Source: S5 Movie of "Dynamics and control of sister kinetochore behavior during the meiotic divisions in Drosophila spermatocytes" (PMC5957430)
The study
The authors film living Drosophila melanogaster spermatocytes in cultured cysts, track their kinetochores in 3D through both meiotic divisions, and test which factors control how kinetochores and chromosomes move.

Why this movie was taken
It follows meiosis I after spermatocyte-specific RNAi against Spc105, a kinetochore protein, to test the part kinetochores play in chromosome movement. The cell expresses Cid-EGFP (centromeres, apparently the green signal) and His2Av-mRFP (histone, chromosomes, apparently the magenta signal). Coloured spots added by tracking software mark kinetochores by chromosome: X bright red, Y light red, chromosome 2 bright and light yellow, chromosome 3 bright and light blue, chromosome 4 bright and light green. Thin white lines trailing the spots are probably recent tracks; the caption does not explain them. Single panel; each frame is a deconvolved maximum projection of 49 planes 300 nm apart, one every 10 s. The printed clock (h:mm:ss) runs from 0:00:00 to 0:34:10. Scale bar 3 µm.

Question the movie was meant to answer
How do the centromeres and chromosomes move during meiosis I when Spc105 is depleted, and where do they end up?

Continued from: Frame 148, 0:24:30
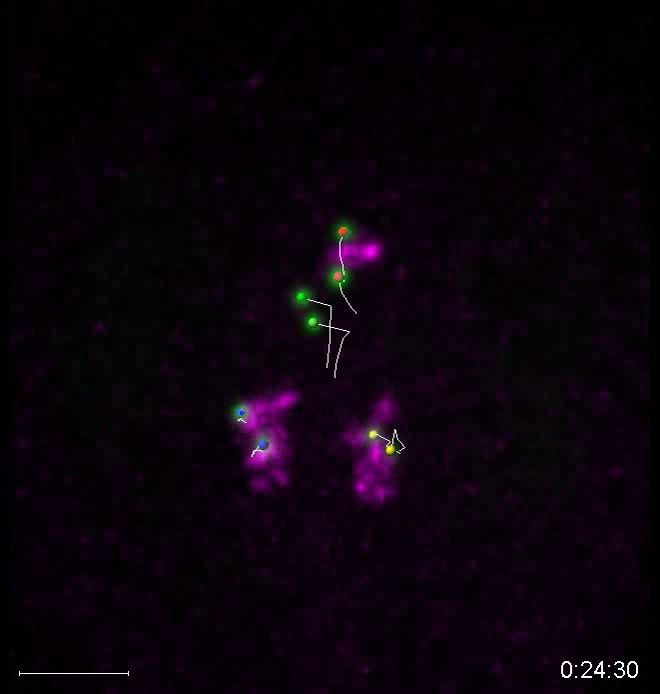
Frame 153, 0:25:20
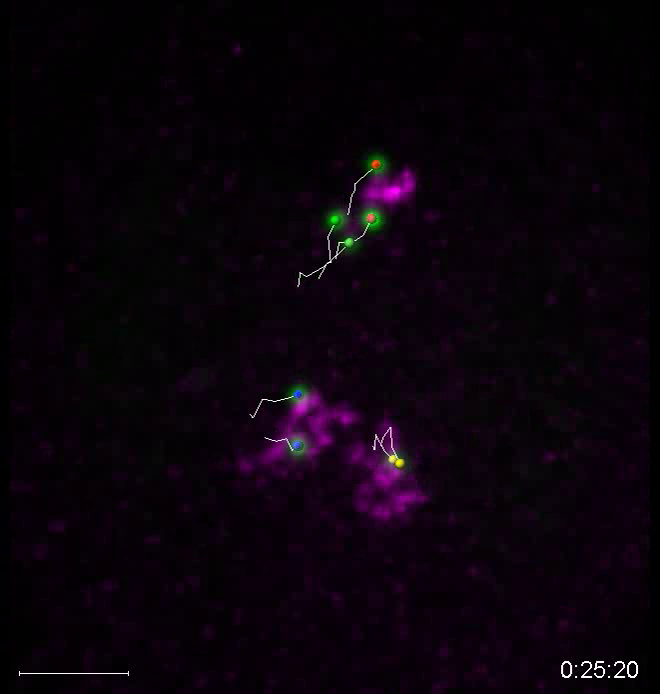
The sex bivalent and fourth chromosomes keep travelling away from the autosomes, each pair still together, so transport has not become homolog separation. X and Y cover about 2 µm, pausing near 25:00 before X jumps again. They spread gradually from 1.25 to 1.5 µm with X leading, as expected if pull on X meets drag or an opposing force through Y. The fourth-chromosome centromeres change places but stay 0.6 to 0.8 µm apart; one lags, then runs 1.5 µm in 20 s. Such stop-and-go motion fits intermittent motor-driven transport along microtubules better than steady anaphase pulling.

The autosomal chromatin begins to loosen, each mass breaking from a compact ball into lobes. In the study's control cell the plate loosens in this way shortly before homologs part, so the cell may be approaching anaphase. Chromosome 3 widens: its centromeres dip below 0.8 µm, then reopen to 1.4 µm as the bivalent shifts toward chromosome 2 and turns parallel to X–Y. Chromosome 2 stays narrow, its centromeres no more than 0.6 µm apart and at times overlapping, then moves away from X–Y late, widening its gap from Y to 6.8 µm. Whole bivalents are thus moving apart, perhaps toward different poles, consistent with weakened bipolar attachment.

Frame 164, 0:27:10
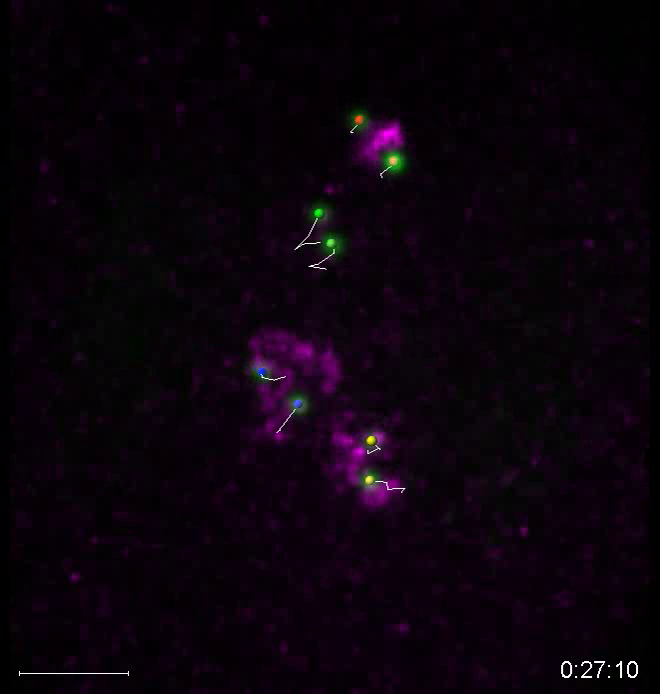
The fourth chromosomes stop accompanying the sex bivalent, showing that the two are transported independently. Both fourth-chromosome centromeres, 0.6 to 0.9 µm apart, slip back more than 1 µm toward the autosomes from 25:40, then turn forward after 26:50, so net force on the intact pair reverses. X and Y continue outward about 1.3 and 1.7 µm, slowly; apart from a brief dip to 1.2 µm near 26:00, they hold about 1.5 µm. Their axis turns about 45°, and chromatin now lies alongside both.

The autosomal chromatin keeps loosening: chromosome 3 spreads into an arc around its centromeres and chromosome 2 into separate clumps, resembling the onset of anaphase in the study's control cell. Chromosome 2 centromeres open from 0.2 to about 1.5 µm by 26:30, then ease to 1.1 µm as the axis keeps turning; tilt, renewed pulling or loosening could each contribute. Chromosome 3 shifts about 1 µm toward the fourth chromosomes, still 1.3 to 1.6 µm wide.

Y is now 7.7 µm from chromosome 2, yet no homologs have clearly separated. Reduced Spc105 probably leaves enough force for transport, but not stable biorientation.

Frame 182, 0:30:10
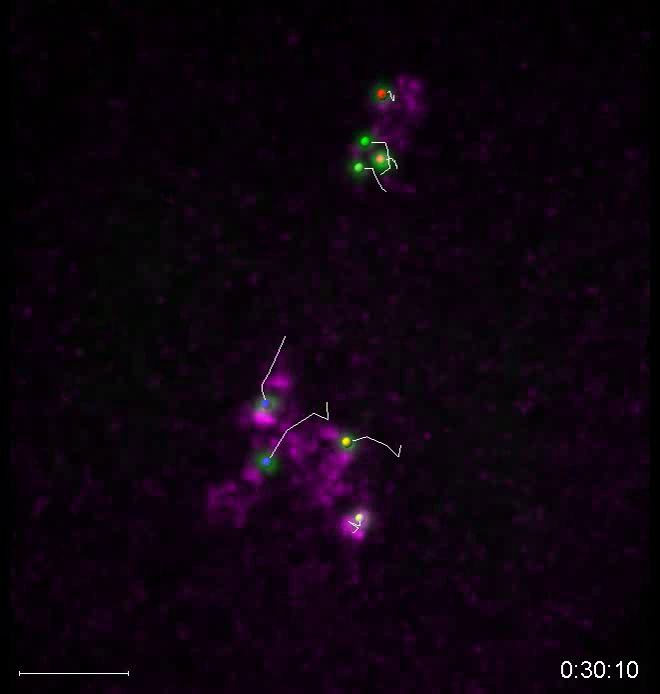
The spermatocyte is probably entering anaphase, for the chromosome 2 homologs widen and do not close again. Their centromeres spread from 1.1 to about 2.7 µm by 29:10, mostly after 28:30, and each then sits on its own cluster of loosened chromatin with a thin zone between. They ease to about 2.1 µm but stay well above their former spacing. This suggests that conjunction between these homologs is weakening or has been released. Chromosome 3 reaches about 2.2 µm and shortens again to 1.6 µm, and X–Y holds about 1.8 µm, so release in those pairs is uncertain.

The fourth chromosomes slip back until 28:10, then run about 2 µm in a minute and rejoin Y. Repeating that route supports transport along persistent microtubules.

After 29:40 both chromosome 3 centromeres move sharply, the inner by about 2 µm in 30 s, and its open chromatin arc is drawn out. The facing chromosome 2 centromere follows about 1.4 µm while its homolog stays put, suggesting shared microtubules or a shared flow. All four axes now lie within about 25°, yet the sex and fourth chromosomes remain nearly 8 µm from chromosome 2. The control cell split its homologs a similar time after the nuclear barrier opened, but from one compact plate.

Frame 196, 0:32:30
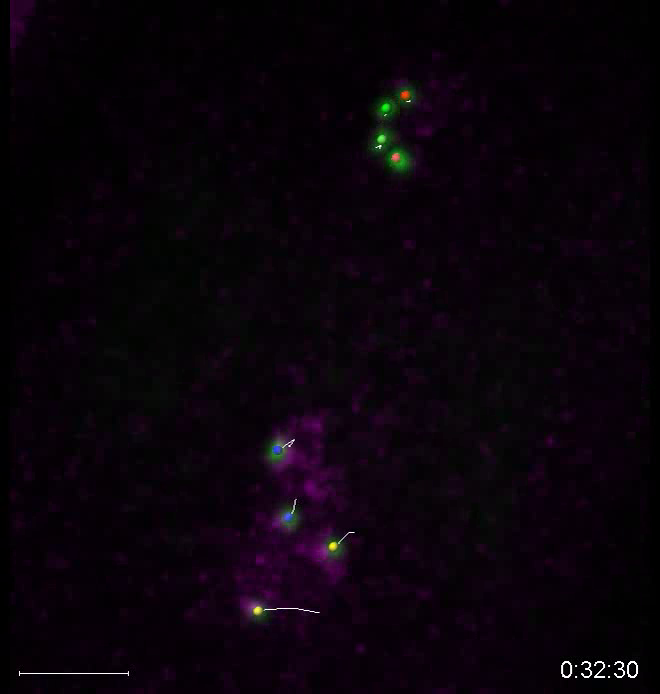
The two groups of chromosomes move farther apart, and each homolog still travels with its partner. Y to the nearer chromosome 2 centromere widens from 7.8 to 10.8 µm, almost entirely because the autosomes travel. Chromosome 2 centromeres advance about 3 and 4 µm, and chromosome 3 about 1.5 µm, away from a nearly stationary sex and fourth-chromosome group. The movement runs roughly along the flanking cytoplasmic bands, so chromosomes are probably going to opposite spindle ends, but as whole homolog pairs rather than one homolog each way.

Chromosome 3 shortens to 0.7 µm by 31:10, then re-extends to 1.9 µm. Chromosome 2 stays about 2 µm or more apart and reaches 2.7 µm as its outer centromere runs sideways after 31:40, turning the axis nearly 60° overall. Only faint chromatin lies between its centromeres, so these homologs have probably come apart while still moving the same way; a thin remaining connection cannot be excluded.

X, both fourth-chromosome centromeres and Y now form a curved row; X–Y holds 1.7 µm. His2Av looks fainter and more diffuse. The same loosening and fading accompany anaphase in the study's control cell, so decondensation on leaving meiosis I is likely, although bleaching could contribute.

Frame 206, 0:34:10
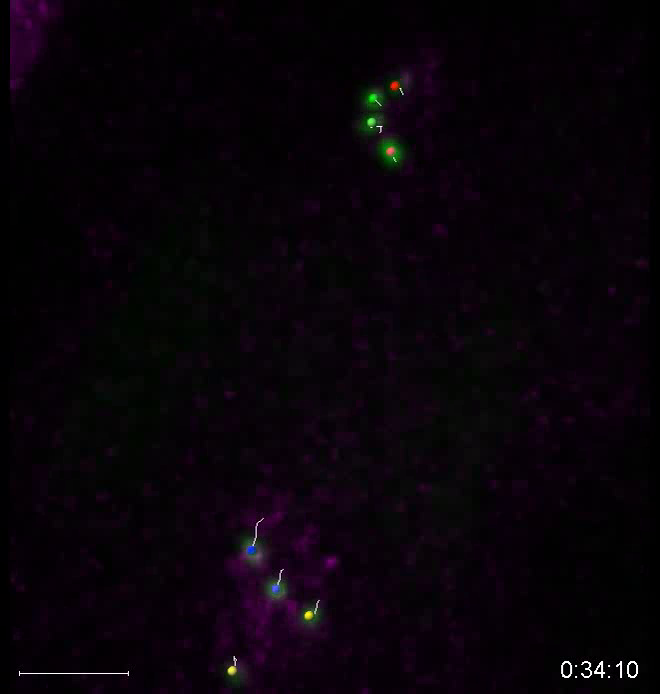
The autosomes travel on away from the sex and fourth chromosomes, so homologs end up together rather than at opposite poles. All four chromosome 2 and 3 centromeres travel about 1.8 to 2.8 µm in nearly the same direction, fastest until about 33:20 and more slowly afterwards, still advancing at the end. The other group shifts outward only 0.2 to 0.6 µm, and Y to the nearer chromosome 2 centromere reaches 12.9 µm.

Chromosome 3 shortens gradually from 1.9 to 1.3 µm as its rear centromere catches up, while chromosome 2 stays 2.6 to 2.9 µm wide as both centromeres move in parallel. Spindle elongation or a poleward flow could carry both homologs, and the direction matches the spindle bands. The timing, fading chromatin and lasting gap between the chromosome 2 homologs all fit anaphase. Homologs have probably been released, at least in chromosome 2, yet were not pulled apart. In other spermatocytes with faulty spindles, homologs can likewise split at anaphase onset and end in the same daughter nucleus (PMC317275). Faint, diffuse His2Av cannot show whether every pair is released.

The centromeres divide four to four, but X, Y and both fourths occupy one end and both autosomal pairs the other. Long-range movement therefore survives Spc105 depletion, while stable biorientation does not appear in this cell.

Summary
Male *Drosophila* meiosis I normally requires conjoined homologs to attach to opposite poles through kinetochores, come under tension, and separate at anaphase. In this spermatocyte, chromatin condensed and the nuclear barrier became permeable by about 3:50. For the next 19 minutes the bivalents wandered, turned, shortened and re-extended. This motion, and most homolog spacing, stayed within the range of the study's colcemid-treated cell relative to nuclear size, so it need not reflect microtubule grip; only chromosome 3 briefly reached a control metaphase span, near 7:00. In the control cell, bivalents instead stretched, stopped turning and formed a compact plate. Here flanking cytoplasm took on a spindle-like layout and the bivalents clustered by 18:00, but their axes matched only briefly, near 18:50 and 22:10. From about 23:00 the sex bivalent and fourth chromosomes moved away from the autosomes, roughly along the inferred spindle axis. The fourths slipped back and caught up again. Chromatin loosened from about 25:00, the chromosome 2 homologs widened lastingly near 29:00, and after 30:00 the autosomes travelled the other way. By 34:10 the groups lay almost 13 µm apart at their nearest centromeres, with histone faint and diffuse, as at control anaphase.

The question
The movie answers this largely. Where the centromeres ended up is clear: at 34:10 X, Y and both fourths lie at one end and both chromosome 2 and 3 pairs at the other, so all four homolog pairs went to the same side as their partners. The manner is also clear: undirected motion without stable biorientation (3:50 to 23:00), then directed group movement apart (23:00 to 34:10) that exceeds anything in the colcemid cell. This fits a need for Spc105 in biorientation, alignment and homolog segregation, but not in long-range separation along the spindle. One cell, compared with one control and one drug-treated cell, cannot prove cause; knockdown level, poles and microtubules are not shown, and projection hides depth.

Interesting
First, the fourth-chromosome pair ran toward the sex bivalent twice, near 24:00 and 29:00, slipping back between. It may use a persistent microtubule track independently of X–Y; moderately confident. Imaging tubulin and poles, with kinesin or dynein perturbation, would test this.

Second, the bivalents' early motion matched that of a cell treated with a microtubule inhibitor. Spc105 depletion may uncouple chromosomes from microtubules almost completely in prometaphase, leaving cytoplasmic flows to stir them; moderately confident, since scaling between cells and residual microtubules are uncertain. Comparing 3D speeds across many cells, and adding actin or organelle markers, would help.

Third, chromatin loosened and chromosome 2 homologs widened about 25 minutes after the nuclear barrier opened, close to the control's anaphase, despite failed alignment. The checkpoint may be weakened by Spc105 loss; it is described as feeble in normal spermatocytes (PMC317275). Released homologs would then be carried to one side together. Moderate confidence for anaphase, low for the checkpoint: conjunction and cyclin B reporters would time release and anaphase onset, and rescue with RNAi-resistant Spc105 would test the cause.

